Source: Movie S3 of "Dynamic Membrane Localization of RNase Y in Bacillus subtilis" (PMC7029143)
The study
The authors tag RNase Y, an endoribonuclease that initiates mRNA decay and carries an N-terminal transmembrane anchor, with a fluorescent protein. They film it in living bacteria and test whether its distribution and behaviour depend on RNA substrates and on partner proteins (the Y-complex).

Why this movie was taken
It is part of the basic description in untreated cells. Strain SSB2048 makes RNase Y fused to superfolder GFP (green) from its native locus and promoter, as the only RNase Y in the cell; earlier recordings used an extra, xylose-induced copy. Cells were grown to mid-log phase in SMS minimal medium at 37°C and placed on an agarose pad. Imaging is by TIRF, which mainly excites fluorophores close to the glass, so the signal comes from the cell side nearest the coverslip. Single panel, continuous illumination, 100 ms exposure per frame, about 30 s in total. No clock or scale bar is printed; the methods give a pixel size of 64 nm, so the field would be about 33 µm wide.

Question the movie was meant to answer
How is RNase Y distributed near the cell surface, and does that distribution change, or stay the same, over seconds?

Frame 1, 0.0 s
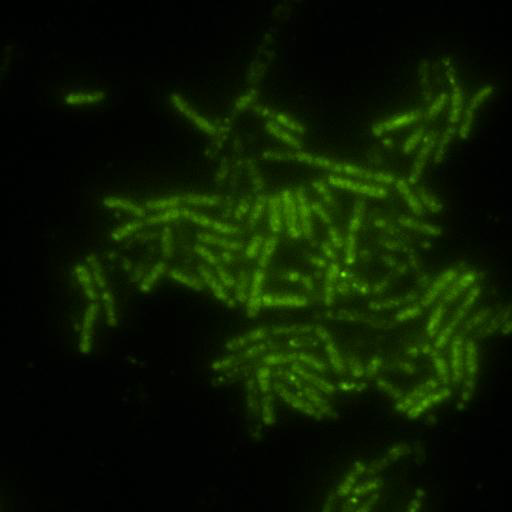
RNase Y begins mRNA decay in these *Bacillus subtilis* rods by cutting transcripts internally, and known work shows that exonucleases then degrade the fragments. Its single N-terminal helix anchors it in the plasma membrane, with the catalytic part facing the cytoplasm, so substrates made at the nucleoid must reach the cell periphery to be cut. The Y-complex proteins (YaaT, YlbF and YmcA) bind RNase Y and modulate its activity. Here every RNase Y molecule carries sfGFP and is made at native levels, so the signal reports the working pool on the coverslip-facing membrane. The movie asks whether that pool stays put or rearranges within seconds.

At the start, RNase Y lines most of each rod, as expected for an enzyme spread through the membrane, but the coverage is mottled, with weak patches and a few much brighter, compact foci among the crowded cells. The haze probably comes from molecules diffusing during the 100 ms exposure, and the foci from slower assemblies of several enzymes, perhaps not engaged with RNA. One frame cannot tell lasting clusters from chance crowding. Dim cells may simply touch the glass poorly, so brightness differences between cells need not mean different RNase Y levels.

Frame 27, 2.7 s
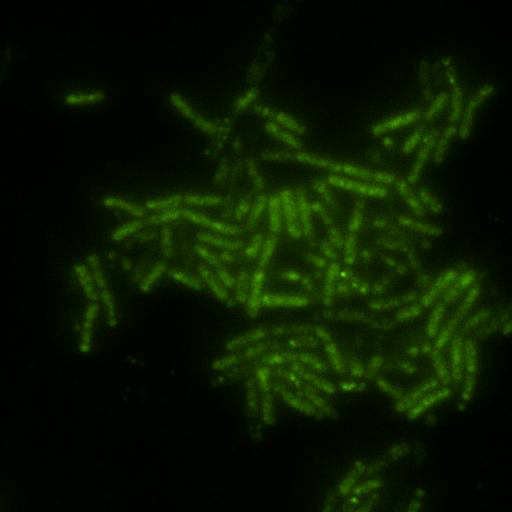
Over these 2.7 s two kinds of RNase Y behaviour begin to separate. Along the well-outlined rods the enzyme keeps its broad coverage, but its fine mottling is already rearranging: patches about 0.3 µm across, near the optical limit and only several percent above or below the local level, form and fade, typically half gone within about 0.5 s. This exceeds camera noise, because neighbouring points rise and fall together over successive frames and each patch spreads as it fades. That is what laterally moving membrane enzyme would produce. Other work describes RNase Y as short-lived foci that diffuse rapidly across the membrane (PMC10303841), so the patches are probably such foci, crowded together and blurred.

The brightest foci, in the faint, crowded centre and in the lower cluster, instead stay in place, so they are lasting structures and not chance crowding. Single-molecule work puts mobile RNase Y near 0.3 µm²/s and its slow pool near 0.03 µm²/s (PMC8565344); even the slow pool would wander about half a micrometre in this time, so these sites are probably large or tethered assemblies. Many lie where cell outlines are weak or broken, so some could mark damaged cells or aggregates. The rods neither move nor grow visibly, and the roughly 10% overall dimming is probably sfGFP bleaching, not RNase Y loss.

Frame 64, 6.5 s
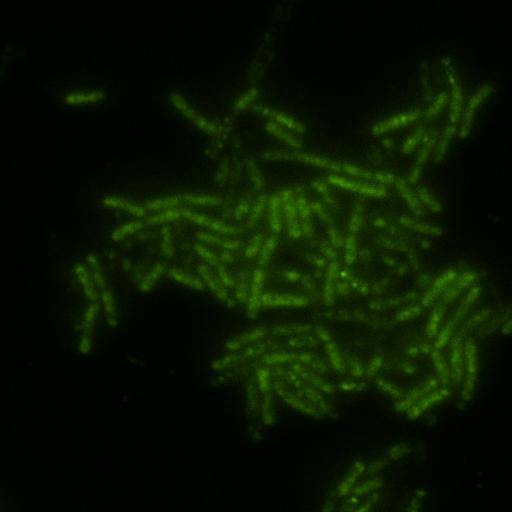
RNase Y keeps its two behaviours, but the lasting foci prove unequal. The brightest central focus and the one in the separate group below the main cluster hold their positions through 6.5 s and keep about four-fifths of their brightness, the same share as the membrane coat. In the packed lower rods the foci fade where they sit to little more than half, clearly more than the coat, and so does one of the small foci beside the brightest central one.

Fading in place faster than the coat would fit sfGFP bleaching in assemblies that take up few fresh molecules, whereas mobile RNase Y along the rods could be replenished from membrane beyond the TIRF-lit zone. Disassembly or a small shift in focus could look the same. Foci that fade only as fast as the coat say nothing about exchange. Along the rods the fine patches keep forming and dispersing within about a second with no directed trend, so the overall distribution stays steady while enzyme moves locally within it.

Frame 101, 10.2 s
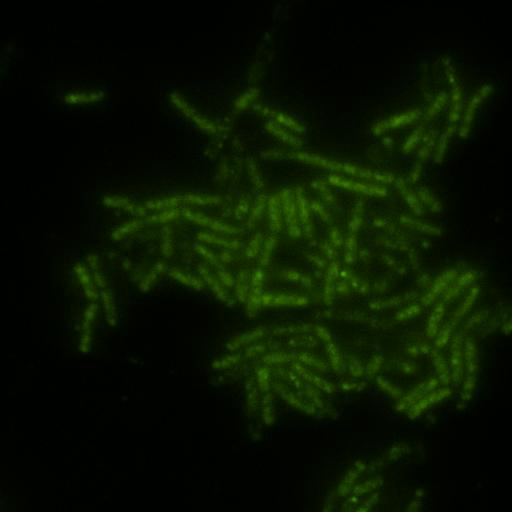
RNase Y stays in the same overall arrangement through 10.2 s while the central foci diverge from one another. Of the two smaller ones trailing beside the brightest, the farther has lost more than half its brightness, but the nearer has hardly dimmed at all, even though the coat has lost about a quarter. Under shared illumination, that difference points to unequal turnover: the nearer site may be gaining fresh enzyme, while the farther bleaches without replacement or loses molecules. The brightest central focus and the one in the separate lower group fade roughly in step with the coat and stay where they were.

The well-outlined rods keep RNase Y along most of their length, and the coat within them keeps shifting. In the isolated rod, a patch roughly half a micrometre from the brighter pole stands out from about 5.7 to 7.8 s and is gone by 8.2 s, after which that pole strengthens. This rod has more enzyme at one pole from the start, now about 1.7 times the level of the rest of the cell; the other rods show no comparable, consistent polar or midcell build-up. A thicker layer of membrane curving through the lit zone, or closer contact with the glass there, could contribute.

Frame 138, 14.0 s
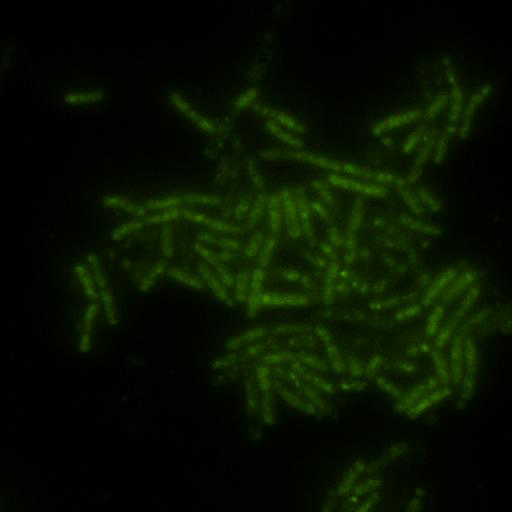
RNase Y builds up at one end of a rod beside the faint centre, toward the right-hand packed group. That end was already somewhat brighter than the rest of the rod; its signal climbs gradually relative to the fading coat, and by about 12 s it sharpens into a compact focus that is about a quarter to a third above its earlier level by 14.0 s. Bleaching alone cannot produce a gain. Mobile enzyme may have been captured into an assembly, or an existing assembly may have moved along the curved membrane into the TIRF-lit zone; a slight tilt of the cell could also reveal it. Its place at a cell end joins the isolated rod's bright pole, but two cells do not show polar targeting.

This focus is a larger, slower version of what goes on everywhere: along the other rods small dense patches of RNase Y keep forming and spreading out, mostly within a second, while the population-wide distribution holds and the coat dims to about two-thirds of its starting level. The brightest central focus still sits in place after 14 s and fades at about the same rate as the coat.

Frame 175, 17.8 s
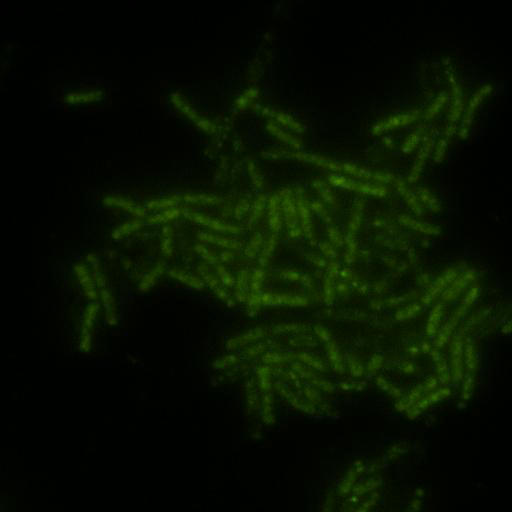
RNase Y now loses the local enrichment it had gained: the focus at the rod end beside the faint centre stays distinct until about 15.3 s, drops within less than a second, and by 17.8 s that end is level with the rest of the rod. As a compact focus it lasted only about 3 to 4 s, after a slower build-up. The abrupt loss contrasts with the smooth decline of the brightest central focus under the same illumination, so uniform bleaching does not easily explain it. The enzyme may have dispersed along the membrane, or the assembly may have left the TIRF-lit zone; bleaching of a very small cluster in a few steps remains possible.

RNase Y foci in the packed lower rods continue to fade where they sit, now at about a third of their starting brightness, while the separate lower group keeps a bright one. In the other rods small patches of enzyme keep gathering and dispersing within a broad coat that dims steadily, so RNase Y's overall distribution stays steady despite constant local turnover.

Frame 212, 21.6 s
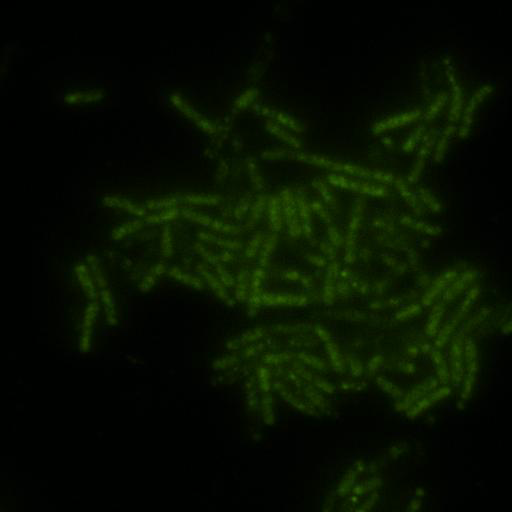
RNase Y's overall arrangement does not visibly change between 17.8 and 21.6 s, but the enzyme within it keeps moving. In the isolated rod a patch gathers near midcell at about 17.6 s, stays for roughly 2.5 s and then disperses, while the bright pole persists; in other rods smaller patches form and spread in under a second. Such motion would keep RNase Y available around the cell periphery for transcripts arriving from the nucleoid, while the average coat stays broad and dims only slightly further.

The brightest central focus still holds its place after more than 21 s, although it is dimmer, and its neighbours are much fainter. The separate lower group also keeps its bright focus. These sites are far more lasting than the patches around them. Both have faded about as much as the coat, so bleaching accounts for their decline, and their dimming does not show whether enzyme in them exchanges. At the rod end beside the faint centre, no lasting focus re-forms.

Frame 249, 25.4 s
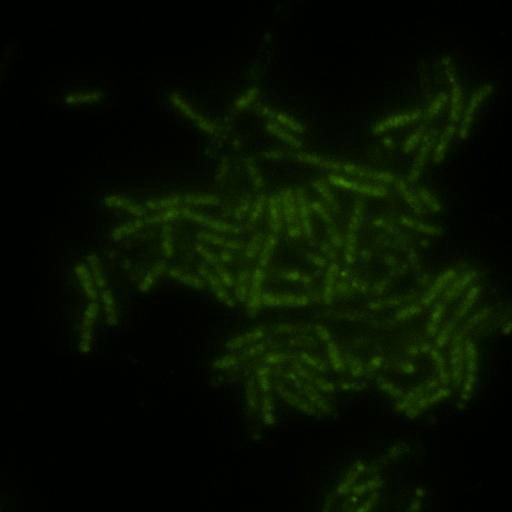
RNase Y keeps its broad membrane coat on the rods through 25.4 s, and one rod, lying beside the long chain above the faint centre, gains a local enrichment. The half toward one end was less than 10% brighter than the other at 21.6 s and becomes about 25% brighter by 25.4 s, holding its brightness while the other half and neighbouring rods dim. Mobile enzyme may have gathered there, or that stretch of membrane may have come slightly closer to the glass; the same half had brightened a little before, around 16–17 s. RNase Y also gathers at one end of a rod in the packed lower cluster, rising from about 22.5 s, peaking near 23.5 s and fading over the next second or two. These are broader and slower than the sub-second patches that keep forming and dispersing along most rods.

The brightest central focus and the one in the separate lower group stay in place, fainter than before. Their sites have now lasted about 25 s, with a decline close to that of the coat and therefore consistent with sfGFP bleaching alone.

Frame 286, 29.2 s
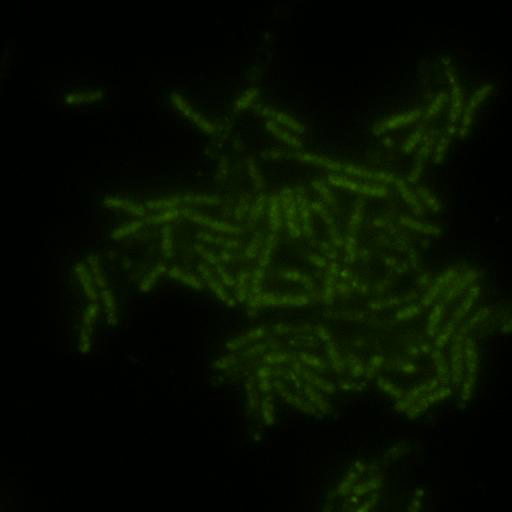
RNase Y does not keep the enrichment in the rod beside the long chain. The brighter half is still about 20% above the other at 26.2 s but is back to its usual slight excess by about 27 s. It was therefore not a lasting assembly. A transient crowding of mobile enzyme, or a brief change in how that membrane sat against the glass, could each explain it.

Elsewhere the rods keep their broad coat, in which small patches still form and spread within about a second. The isolated rod's bright pole tightens into a compact focus at about 27–29 s; the other rods show no consistent build-up at poles or midcell. Over about 29 s, RNase Y's average distribution thus stays steady while local density keeps turning over, as a mobile membrane enzyme would give, although single-molecule tracking would be needed to say how freely each molecule moves. The brightest central focus and the one in the separate lower group remain in place, much dimmed, so a few sites persist throughout. Whether those foci are working complexes, RNA-free enzyme or aggregates in damaged cells remains open.

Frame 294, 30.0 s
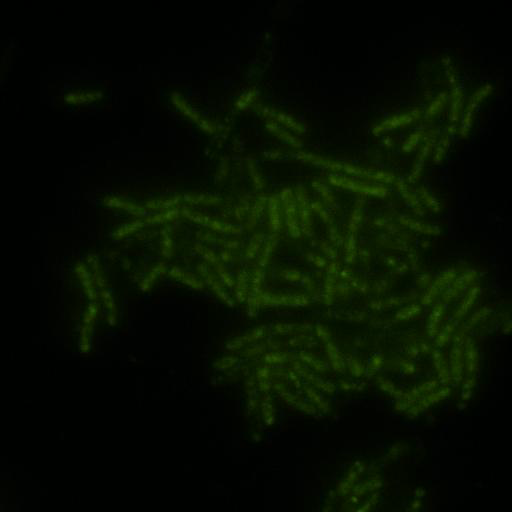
RNase Y does not visibly redistribute overall in this last 0.8 s: the rods keep their shifting, mottled membrane coat, and the isolated rod keeps its brighter pole, now less compact. A cell can therefore hold a steady average enzyme supply around its periphery over 30 s while the enzyme beneath that average keeps moving; the spreading of small patches over the last 10 s is as quick as in the first 10 s, even though about half the signal has bleached.

The brightest central focus and the one in the separate lower group are still in place, faint but distinct. The frames show that these sites persist, not that the same molecules stay in them. In these untreated cells, then, most visible RNase Y forms a broad, locally restless coat, with few lasting foci and occasional enrichments that last seconds. Whether RNA or the Y-complex controls either state needs the comparison conditions.

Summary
RNase Y starts mRNA decay from the plasma membrane, so a broad supply around the cell periphery lets it meet transcripts that diffuse out from the nucleoid. From 0 to 30 s, most rods keep a membrane coat of RNase Y with no consistent build-up at poles or midcell; the isolated rod is an exception, with one pole about 1.4 to 1.8 times brighter than the rest throughout. Within the coat the enzyme keeps moving: patches about 0.3 µm across, only several percent above or below the local level, form and spread, typically half gone within about 0.5 s. This turnover exceeds noise and is alike in the first and last 10 s. The coat dims by about half over 30 s, most likely through sfGFP bleaching.

A few compact foci behave differently. The brightest central one and one in the separate lower group stay in place throughout and fade about as much as the coat. Foci in the packed lower rods fade faster, to little more than half by 6.5 s. Larger enrichments last seconds: a rod end brightens gradually, forms a compact focus from about 12 s, and loses it abruptly after 15.3 s; half of another rod brightens to a peak near 25.4 s and evens out by about 27 s. The cells show no visible growth or movement.

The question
The movie answers the question at the level of enzyme density. Near the coverslip-facing surface, RNase Y forms a broad, uneven coat along most rods, plus a few foci. The average pattern stays the same over 30 s, while the fine distribution changes within a second. Its patches spread at roughly 0.02 µm²/s, close to the 0.03 µm²/s reported for the slow pool of single RNase Y molecules (PMC8565344), and other work describes RNase Y as short-lived foci diffusing across the membrane (PMC10303841). The value is approximate, because crowding, haze and the 100 ms exposure blur the patches and hide faster molecules. No individual molecules are followed, and this movie alone cannot say whether RNA or the Y-complex sets the pattern. Rifampin-treated cells in a companion movie show patches of higher contrast, but they are far less crowded, so the two are not directly comparable.

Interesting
1. Many lasting RNase Y foci lie where cell outlines are faint or broken. They may be aggregates in damaged cells rather than decay complexes. Confidence is moderate for the location and low for the cause, since these cells may just touch the glass poorly. A membrane-integrity dye with brightfield images, and another tag, would test this.

2. Lasting foci fade at different rates: the two brightest in step with the coat, several lower ones and one small central one faster, and another small central one hardly at all during the first 10 s. Their enzyme may exchange at different rates, or some assemblies may come apart. Confidence is high for the difference and low for the mechanism. Photobleaching recovery on single foci, and intermittent illumination to separate bleaching from disassembly, would help.

3. RNase Y's patches could be enzyme working on RNA or enzyme waiting between RNA encounters. Foci are reported to become more abundant and larger after transcription arrest (PMC10303841), yet single molecules become more mobile (PMC8565344), so the two views do not match simply. Confidence is high that the patches move and low for what they are. Tracking single molecules and patches in the same cells, with and without rifampin, would test it.

